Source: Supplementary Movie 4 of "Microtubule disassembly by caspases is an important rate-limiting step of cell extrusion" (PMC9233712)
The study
The authors film the Drosophila pupal notum, a single-layer epithelium on the back of the thorax, to learn how cells that are being eliminated shrink their apical surface and leave the layer (cell extrusion), and which cytoskeletal components are involved.

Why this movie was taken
It is part of the basic description of extrusion in untreated tissue, here for Rho, a regulator of F-actin and myosin II. It follows an extruding cell in the midline region, in pupae about 16 h after pupal formation. Green is aniRBD-GFP, the Rho-binding domain of anillin, used to report Rho localisation; magenta is E-cad-tdTomato, marking cell-cell junctions. Images are local projections of confocal stacks near the apical surface. The caption mentions left (green) and right (magenta) images, but the frames seen are a single green and magenta overlay. The paper does not identify the bright spots. The clock runs from 00:00 to 30:00 min:s in 16 frames (about 2 min apart if evenly spaced). Scale bar 5 µm.

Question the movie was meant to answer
Where is the Rho signal while a cell extrudes, and does it change over time?

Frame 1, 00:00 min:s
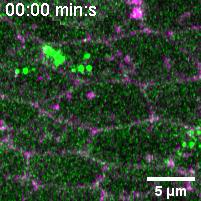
The midline epithelium of the pupal notum is a single layer of cells held together by E-cadherin junctions, and it constantly loses some cells by extrusion. An eliminated cell shrinks its apical surface while its neighbours stay attached and close over it. Active Rho is the likely upstream switch: in other epithelia, GTP-bound Rho drives formin-dependent actin assembly and, through Rho kinase, myosin II activation, tightening a contractile ring at the junctions or pulsing across the medial apical cortex. The anillin Rho-binding domain is recruited by active Rho, so its accumulation should show where and when contraction is being ordered, whether steadily, in pulses or only late.

At the start, the tissue looks relaxed. E-cad-tdTomato outlines broad, elongated cells with thin, patchy junctions, and no cell has yet collapsed to a small apex, so the extruding cell cannot be singled out with confidence. The Rho sensor is mostly diffuse, as expected for unbound probe in the cytoplasm, with at most faint enrichment along some junctions and no continuous ring. The intense round spots and the larger elongated body are unidentified; they could be probe aggregates, vesicles or autofluorescent material, and their compact shapes away from junctions argue against reading them as cortical Rho activity.

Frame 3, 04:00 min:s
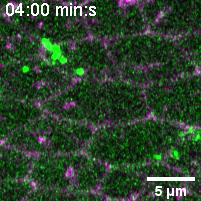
The cells have not begun a detectable constriction in these four minutes. The central cell keeps its long apical outline, with its E-cadherin vertices at both ends almost where they were, and its neighbours hold their shapes too. The Rho sensor remains diffuse across the apices and only weakly raised along some junctions, with no ring and no medial pulse above the noise. If this cell is the one to be eliminated, it is not yet under strong Rho-driven contraction, although weak or brief activity could be missed at two-minute sampling.

What does move is the bright sensor-channel material: the rows of small spots reduce to single spots, the larger body becomes lumpier, and new spots appear near the lower right-hand cell border. Such reshuffling beside nearly static junctions fits mobile vesicles or aggregates, possibly drifting in and out of the projected depth, better than anchored cortical Rho. The E-cadherin puncta away from junctions also shift, perhaps as trafficking vesicles.

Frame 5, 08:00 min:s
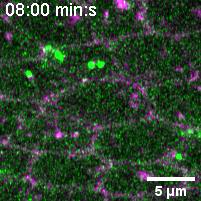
The central cell, the likeliest candidate for extrusion, has still not begun a detectable constriction at 08:00. Its apex remains about 11-12 µm long, and the small displacements of its left tip, about 0.3 µm or less, are no larger than the wobble of the whole tissue between frames. Its right vertex and the neighbours' outlines hold as well, so whatever prepares the cell for elimination has not yet changed its apical shape.

The Rho sensor agrees with this: it stays diffuse, with no ring around the cell, no medial focus and an interior level unchanged since the start. If the cell is already committed to leave, that commitment involves no Rho activity strong or lasting enough to show here.

E-cadherin is uneven, with part of the lower border fading and puncta clustering inside the right end. That could reflect endocytosis or junctions slipping out of the projected depth.

The bright bodies above the cell keep rearranging, the large one breaking up and a nearby single spot giving way to a displaced pair, further evidence against anchored cortical Rho.

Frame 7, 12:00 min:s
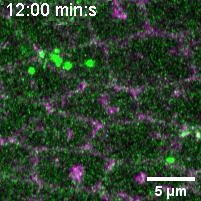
The central cell now begins to constrict, and from both ends as well as across its middle. Its upper border sinks inward by roughly 0.5 µm, its right end draws in by about 1 µm, and its left tip, still in place at 10:00, moves inward by about 0.8 µm by 12:00. The apex falls from about 11.5 to 9.7 µm long and loses roughly a third of its area. Patchy E-cadherin makes these values approximate, but the borders remain joined to neighbouring junctions, as expected if the neighbours stay attached and stretch into the space.

The Rho sensor still forms no ring or medial focus. The diffuse signal over this apex is slightly higher at 12:00 than before, but not clearly beyond its variation between frames. Constriction therefore starts without a local Rho peak, although weak or brief activity could be missed with this probe and sampling.

E-cadherin puncta near the right end now lie further inside the cell, possibly internalised junctional material. A transient ring-shaped E-cadherin body in a lower neighbour also suggests endosomal traffic.

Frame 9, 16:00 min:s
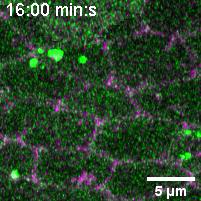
The central cell keeps shrinking its apex, now mostly along its long axis. Its left tip moves inward in two similar steps, about 0.9 µm in total, while its upper right vertex shifts inward by roughly 0.5 µm, so the apex shortens from about 9.7 to 8.4 µm. Its width changes little, and its area falls by about a fifth.

The cell stays attached as it shrinks: E-cadherin marks its right-hand junction more continuously by 16:00, as the puncta just inside it are lost from view. Those puncta may have joined the junction, been internalised or left the projected depth.

The diffuse Rho sensor signal now rises modestly over this apex. It is about a quarter above its level in the first ten minutes, while the neighbours' levels stay flat. This could be weak Rho activation across the medial cortex accompanying constriction. It could equally be cytoplasmic probe becoming denser as the apex narrows, because the rise is even and only brings the cell up to the level of its brighter neighbours. No ring or focus forms.

The bright bodies above partly merge or overlap into a larger one by 16:00, again behaving like mobile vesicles or aggregates.

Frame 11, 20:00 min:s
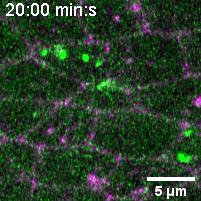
The central cell keeps closing its apex, now both across its short axis and from its left end. The E-cadherin vertex where its lower border meets the junction between two lower neighbours moves inward by about 1 µm, in two steps. The left tip retracts by a similar amount, leaving behind a longer E-cadherin line shared by the left-hand neighbours. The apex shrinks from about 24 to 15 µm2 and is now about 7 by 3 µm, so it keeps roughly its original proportions. Both the lower and left neighbours' junctions follow the retreating corners, as expected if attached neighbours are spreading into the space the cell gives up.

The first candidate for local Rho accumulation appears at 20:00: the sensor brightens in an irregular patch about 2 µm long on the upper border. It could be a burst of active Rho recruiting contractile actomyosin. However, its brightest parts resemble the mobile bodies, which spread into a chain and then separate, one now lying between their cluster and the patch, so an arriving aggregate is also plausible. It is seen only once, well after constriction began and away from the moving corners, and no ring forms, so it cannot explain the shape change so far.

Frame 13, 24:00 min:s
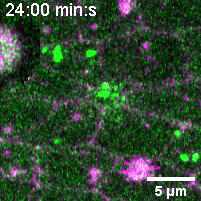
The extruding cell loses about half of its remaining apex in these four minutes while its Rho signal builds up to cover most of it. Both ends draw inward, the left by nearly 2 µm and the right by about 1 µm, leaving an apex of roughly 4 by 2 µm, about 7 µm2. The sensor patch on the upper border is still there at 22:00, where E-cadherin traces a junction between two upper neighbours leading to it. By 24:00 it is a brighter, lobed cluster with smaller granules and haze, and the total signal above background has roughly doubled since 20:00.

Persistence and growth at one place, within the closing apex, make sustained Rho activity more likely than an arriving aggregate. It could add contractile actomyosin late in the closure. Yet no closed ring forms, and the round granules still allow vesicles or aggregates concentrating in the shrinking cell.

The junction between the lower neighbours becomes traceable again and still reaches the cell, so attachment seems maintained.

Two large bodies appear at 24:00. One is bright in both channels and ringed by a zone without tissue signal, so the projection there probably captured something at another depth; the other is mainly E-cadherin-positive. They remain unidentified and need not belong to the extrusion.

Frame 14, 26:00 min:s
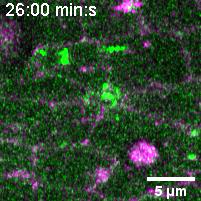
The extruding cell holds its Rho signal over a small, still closing apex. The sensor cluster changes shape more than amount: total signal is about a tenth lower than at 24:00. The main patch, about 2-3 µm across, becomes curved, its brightest part lies roughly 0.5 µm further into the cell, and most of the haze toward the lower border has gone. A fainter patch that mixes sensor and E-cadherin now lies on its left side, where the left-hand neighbours' junction arrives. Active Rho over the medial apex and at an adjoining vertex, where it could promote actomyosin contraction, would produce this. Clumping or crowding of aggregates would too, and the arc is open, so I would not call it a contractile ring.

A short E-cadherin segment flanks the patch on the right, and the junction between the lower neighbours still reaches toward it, though its far part has faded. The neighbours therefore probably remain attached, but the cell's full outline cannot be traced.

The large E-cadherin-channel body below moves about 1.5 µm and rounds up while nearby tissue shows no matching shift, so it is probably a mobile body unrelated to this constriction.

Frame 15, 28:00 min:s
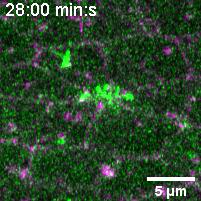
The extruding cell probably strengthens and broadens its late Rho signal. Total sensor signal rises by about 40% from 26:00. The patch becomes an irregular central cluster about 2.5 µm deep, joined by flanking patches, the left one growing from the faint mixed patch already there. Together they span about 5.5-6 µm along the cell's former long axis. That is longer than the roughly 4 µm apex last traceable at 24:00, so the signal probably extends onto the neighbouring vertices and junctions that converge on the closing cell. The left patch overlaps E-cadherin, which fits junctional Rho there. Active Rho could thus cover both the medial apex and its surrounding junctions, but there is still no closed ring.

Aggregates remain possible, since the chain of sensor bodies above vanishes as the cluster spreads, although no transfer is visible.

E-cadherin between the lower neighbours persists as puncta leading to the cluster, consistent with continued attachment. The large round E-cadherin-channel body disappears without comparable loss of nearby junctions, supporting its being unrelated.

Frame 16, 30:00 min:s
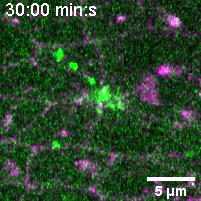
The extruding cell ends the movie with strong sensor signal over a small apical region, probably as late Rho activity while its apex closes. The brightest part pulls in to an irregular patch about 3-3.5 µm across, and the flanking patches fade, the left one leaving only mixed haze. Total signal drops by less than a tenth, so the Rho signal is mainly redistributed toward the centre rather than lost. No closed ring forms.

Neighbours probably remain attached: E-cadherin traces a junction from the left toward the patch, a fainter one from above, and a spot lies at its lower edge. These junctions converge on the patch, as expected around a closing cell, but the residual outline is still unreadable, so complete closure is not shown.

The sensor body above becomes two spots, and a third appears beside the cell, re-forming a chain. Mobile aggregates or vesicles therefore remain an alternative for part of the signal. Overall, constriction began with no local Rho focus, only a modest diffuse rise accompanied it from about 12:00-14:00, and local accumulation appeared from about 20:00, when most of the apex had already been lost. The broad E-cadherin-channel patch in the right neighbour is unexplained.

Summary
An epithelium eliminates a cell by shrinking its apex while E-cadherin junctions keep neighbours attached. Active Rho can drive this by ordering actin assembly and myosin II activation. From 00:00 to about 08:00 the central cell stayed broad, roughly 12 by 5 µm and about 45 µm2, with a diffuse Rho sensor and only faint junctional signal. Constriction started between about 10:00 and 12:00 and continued steadily: the apex was about 24 µm2 at 16:00, 15 µm2 (7 by 3 µm) at 20:00 and 7 µm2 (4 by 2 µm) at 24:00. Length and width fell together, so the cell kept roughly its original proportions. Neighbouring junctions followed its retreating corners and lengthened, as expected if attached neighbours fill the space. The diffuse sensor signal over the apex rose by about a quarter at 14:00-16:00. A local patch appeared at 20:00 on the upper border, became a lobed cluster over most of the apex by 24:00, and stayed strong but changeable in shape to 30:00. It probably reports late Rho activity, although aggregates or vesicles could contribute. Patchy E-cadherin hides the final outline, so complete closure and departure from the layer are not shown.

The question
The movie answers this in part. The Rho sensor does change over time, in two phases. From 00:00 to 10:00 it is diffuse and steady; from about 12:00-14:00 to 18:00, as the cell constricts, it stays diffuse but becomes about 20-30% brighter over this apex while neighbours stay flat. That rise could be weak medial Rho activity or probe crowding in a shrinking apex. From 20:00 the sensor accumulates locally, first at the upper border, then across the closing apex and probably onto adjoining junctions (24:00-30:00), with no resolved closed ring. Comparing 08:00, 16:00 and 20:00 shows that about two thirds of the apex is lost before the first bright patch; 24:00 and 28:00 show the late accumulation. In companion movies of other extruding cells, F-actin also gathers over the closing apex and myosin II forms a bright knot at its edge, which favours real Rho activity over aggregates. Similar bright mobile bodies, weak E-cadherin, one cell and two-minute sampling leave the patch's identity and exact onset uncertain. Timing alone does not show that Rho drives closure.

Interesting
1. About two thirds of the apical area is lost, with the cell's proportions nearly kept, before any local Rho accumulation. A contraction focused on one border or axis is therefore an unlikely starter; baseline contractility, loss of internal support or neighbour pressure could begin extrusion. In this tissue, caspase-driven microtubule disassembly has been reported to promote deformability and the start of extrusion [PMC13687027], which would fit, but microtubules are not imaged here. I am fairly sure of the order and unsure of the cause. Faster imaging with quantified Rho, myosin II and microtubules, and acute Rho inhibition before or after onset, would test it.

2. The late sensor signal more than doubles between 20:00 and 28:00, yet its shape changes every two minutes: a curved patch at 26:00, a 5.5-6 µm spread at 28:00, a central patch at 30:00. Sensor bodies also form a chain pointing toward the cell at 30:00. This could be fluctuating medial and junctional Rho activity or delivery of vesicles or aggregates. My confidence in the net rise is high, in pulsing low. A binding-dead sensor, myosin II co-imaging and full-depth stacks with endosomal markers would separate them.

3. A granular E-cadherin-channel body about 3 µm wide appears below the cell at 24:00-26:00, then vanishes by 28:00. It might be tdTomato-rich degraded material, perhaps carried by a phagocyte beneath the epithelium. This is a guess; haemocyte and lysosome markers with full-depth imaging would test it.

